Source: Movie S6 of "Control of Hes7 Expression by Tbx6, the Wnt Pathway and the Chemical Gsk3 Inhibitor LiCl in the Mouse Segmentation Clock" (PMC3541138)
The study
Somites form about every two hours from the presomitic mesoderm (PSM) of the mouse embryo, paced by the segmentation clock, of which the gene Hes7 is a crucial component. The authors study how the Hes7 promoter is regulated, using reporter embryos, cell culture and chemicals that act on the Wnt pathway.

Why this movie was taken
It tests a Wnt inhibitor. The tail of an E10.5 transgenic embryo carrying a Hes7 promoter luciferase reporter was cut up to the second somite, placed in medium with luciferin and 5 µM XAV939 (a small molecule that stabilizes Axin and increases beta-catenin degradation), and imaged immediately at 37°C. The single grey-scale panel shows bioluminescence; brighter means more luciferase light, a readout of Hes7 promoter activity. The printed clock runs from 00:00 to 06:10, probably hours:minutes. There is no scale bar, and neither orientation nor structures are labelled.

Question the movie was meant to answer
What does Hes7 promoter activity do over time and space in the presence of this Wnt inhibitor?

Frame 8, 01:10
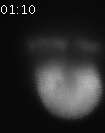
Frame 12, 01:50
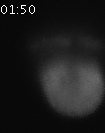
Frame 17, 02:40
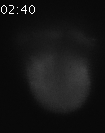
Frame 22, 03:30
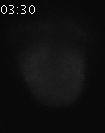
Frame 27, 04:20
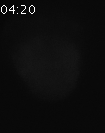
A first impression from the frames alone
The existing activity phase ends, no second cycle starts, and the light settles on no basal floor. Frames: the U-shaped posterior domain is near its peak to about 00:40. It then dims continuously to near background by 06:10, with no rebound and no plateau. Notes: the untreated tail (Movie S1) turns up after about 03:00, and the 1 µM XAV939 tail (Movie S5) brightens again. Established: Hes7 protein represses its own promoter and is short-lived, so a fading repressor should release the promoter. Inference: the promoter stays silent because activation is missing, not because repression persists. The lack of a plateau suggests little Wnt-independent basal activity, and a sum of strong unsynchronised cells should have levelled off. The difference between 1 and 5 µM hints at a threshold between damping and arrest. This is one tail, and falling health is not excluded.

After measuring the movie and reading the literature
High-dose Wnt inhibitor movie: clock reporter fades out
In one mouse embryo tail given a high dose of a Wnt-blocking drug, the glow that reports a segmentation-clock gene fades smoothly to nothing without starting another cycle, which the paper already shows and which the movie cannot distinguish from the tissue or reporter simply failing.

Hes7 represses itself, so in a healthy PSM its promoter should switch on again as the repressor disappears. The first reader saw that in 5 uM XAV939 it does not, and that the light settles on no floor.

What cannot be tested comes first. This is one tail. There is no constitutive light, viability check, vehicle match, washout or Hes7 protein, and published work with 20 times the dose found mouse Lfng delayed but still dynamic in 12 of 20 explants. Cause is therefore open.

The observation holds in 1 of 1 tail. After a flat first half hour the tail bud and both arms fade together from about 220 grey levels to 2-3 by 06:00, and the file stays dark to 09:40. The fade is uninterrupted for 9.2 hours and 588-fold, close to one exponential of 50-54 min half-life with a fitted floor near zero. It is not perfectly uniform: the anterior bands lag between one and three hours, and small slow residuals remain. The measure detects an added floor of 0.2% and an added synchronous rhythm of 1%, so strongly pulsing unsynchronised cells are ruled out.

None of five other tails loses its light; they end at 44-138% of their start. Early dimming is ordinary: all five dip, to 36-70%. S1, S5 and S7 then rise 2.8-8.7 fold from their minima, S4 3.1-fold, while S3 cycles at a lower level. Falls as fast as here occur in S5 and S7 but not in the untreated S1. The distinguishing fact is absence of recovery.

Loss of Wnt activation is plausible (about 45%): beta-catenin, Lef1 and Tbx6 drive this promoter, Hes7 transcription falls in Wnt3a hypomorphs, 10 uM XAV939 lowers Axin2 in mouse caudal explants, and high CKI-7 severely lowers Hes7. Failure of the explant or light reaction is nearly as likely (about 40%). Missing activation versus persistent repression is untested. A threshold between 1 and 5 uM rests on one movie at each dose.

The source paper already reports the result: its text says 5 uM downregulated promoter activity, and Figure S7A shows this same tail hourly, dark beside the cycling control and 1 uM tails. Its summary scheme has Wnt activating the promoter. Only a half-life and a limit on residual light are added, and neither settles mechanism. The finding is real, already in print, and mainly useful as a caution that the arrest conflicts with later XAV939 work and needs health controls.

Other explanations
(1) General failure of this explant or of the light reaction (health, ATP, oxygen, luciferin, toxicity): about 40%. For: n = 1; similar half-lives in tail bud, arms and midline, with no clear posterior-first pattern; published dynamics at 20 times the dose; tails can fade late without cycling (S4, 40 mM LiCl, falls 3.1-fold over 8.2 h from 11.8 h). Against: the lit domain keeps one coherent outline and goes on shifting for hours; 5 of 5 other tails kept substantial light for 10-20 h; the published 100 uM study found no significant change in the proliferation and apoptosis assays (chick). Not excluded. (2) Repressor persistence: about 10%. XAV939 raises NICD in cell lines, which would favour activation; Hes7 protein unmeasured. (3) Strongly cycling but desynchronised cells: below 3%; they would leave a floor, and any floor is below about 0.2-0.3% of the start. (4) Focus, drift or display artefact: below 3%; 588-fold fall with a stable background, though the display scaling used to make the movie is not stated.

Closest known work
Nearest: PMC3541138 (source; opened): same tail, same result in text and Fig. S7A; only the kinetics are added here. PMC2686089 (Gibb 2009; opened passages): 100 uM CKI-7 slows mouse Lfng (11/22) and Hes7 (7/12); 200 uM severely downregulates Lfng, Hes7 and Lef1; same slow-then-lose dose pattern, different Wnt-related inhibitor, fixed explants. PMC4601006 (Wiedermann 2015; opened passages): 100 uM XAV939 delays mouse Lfng (19/26), still dynamic (12/20); same drug, different gene and readout, conflicting outcome. PMC6607002 (opened passages): 10 uM XAV939 raises NICD in cell lines. PMC6078331 (opened passages): 10 uM XAV939 lowers Axin2 (7/7) and cMyc (4/5). PMC5869006 (word search inside only; no match). What is left as new: a half-life and an upper limit on residual light in one tail.

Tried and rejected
Decay clearly slower than reporter turnover (residual promoter activity): early estimates of very steep falls elsewhere were contaminated by first frames, timestamps and image edges; with tracked regions the rates overlap in S5 and S7, so dropped. Hidden small rhythm: no 2-2.5 h component above about 1%; a 3% component at 3-3.3 h in a check is slow curvature and is not seen at that size in the untracked fit (1.7% residual). The first reader's 'damping' at 1 uM: S5 levels at a high value, but the authors found an unchanged period (n = 2), and this is one movie. Early dip as a drug effect: rejected, since 5 of 5 other tails dip from their starting light, to 36-70%; here it falls to 1% by 06:50 and does not recover. S3 (40 mM LiCl) keeps cycling but ends at 44% and gains only 1.04-fold after its under-7-h minimum, so 'every other tail rebounds strongly' is not claimed.

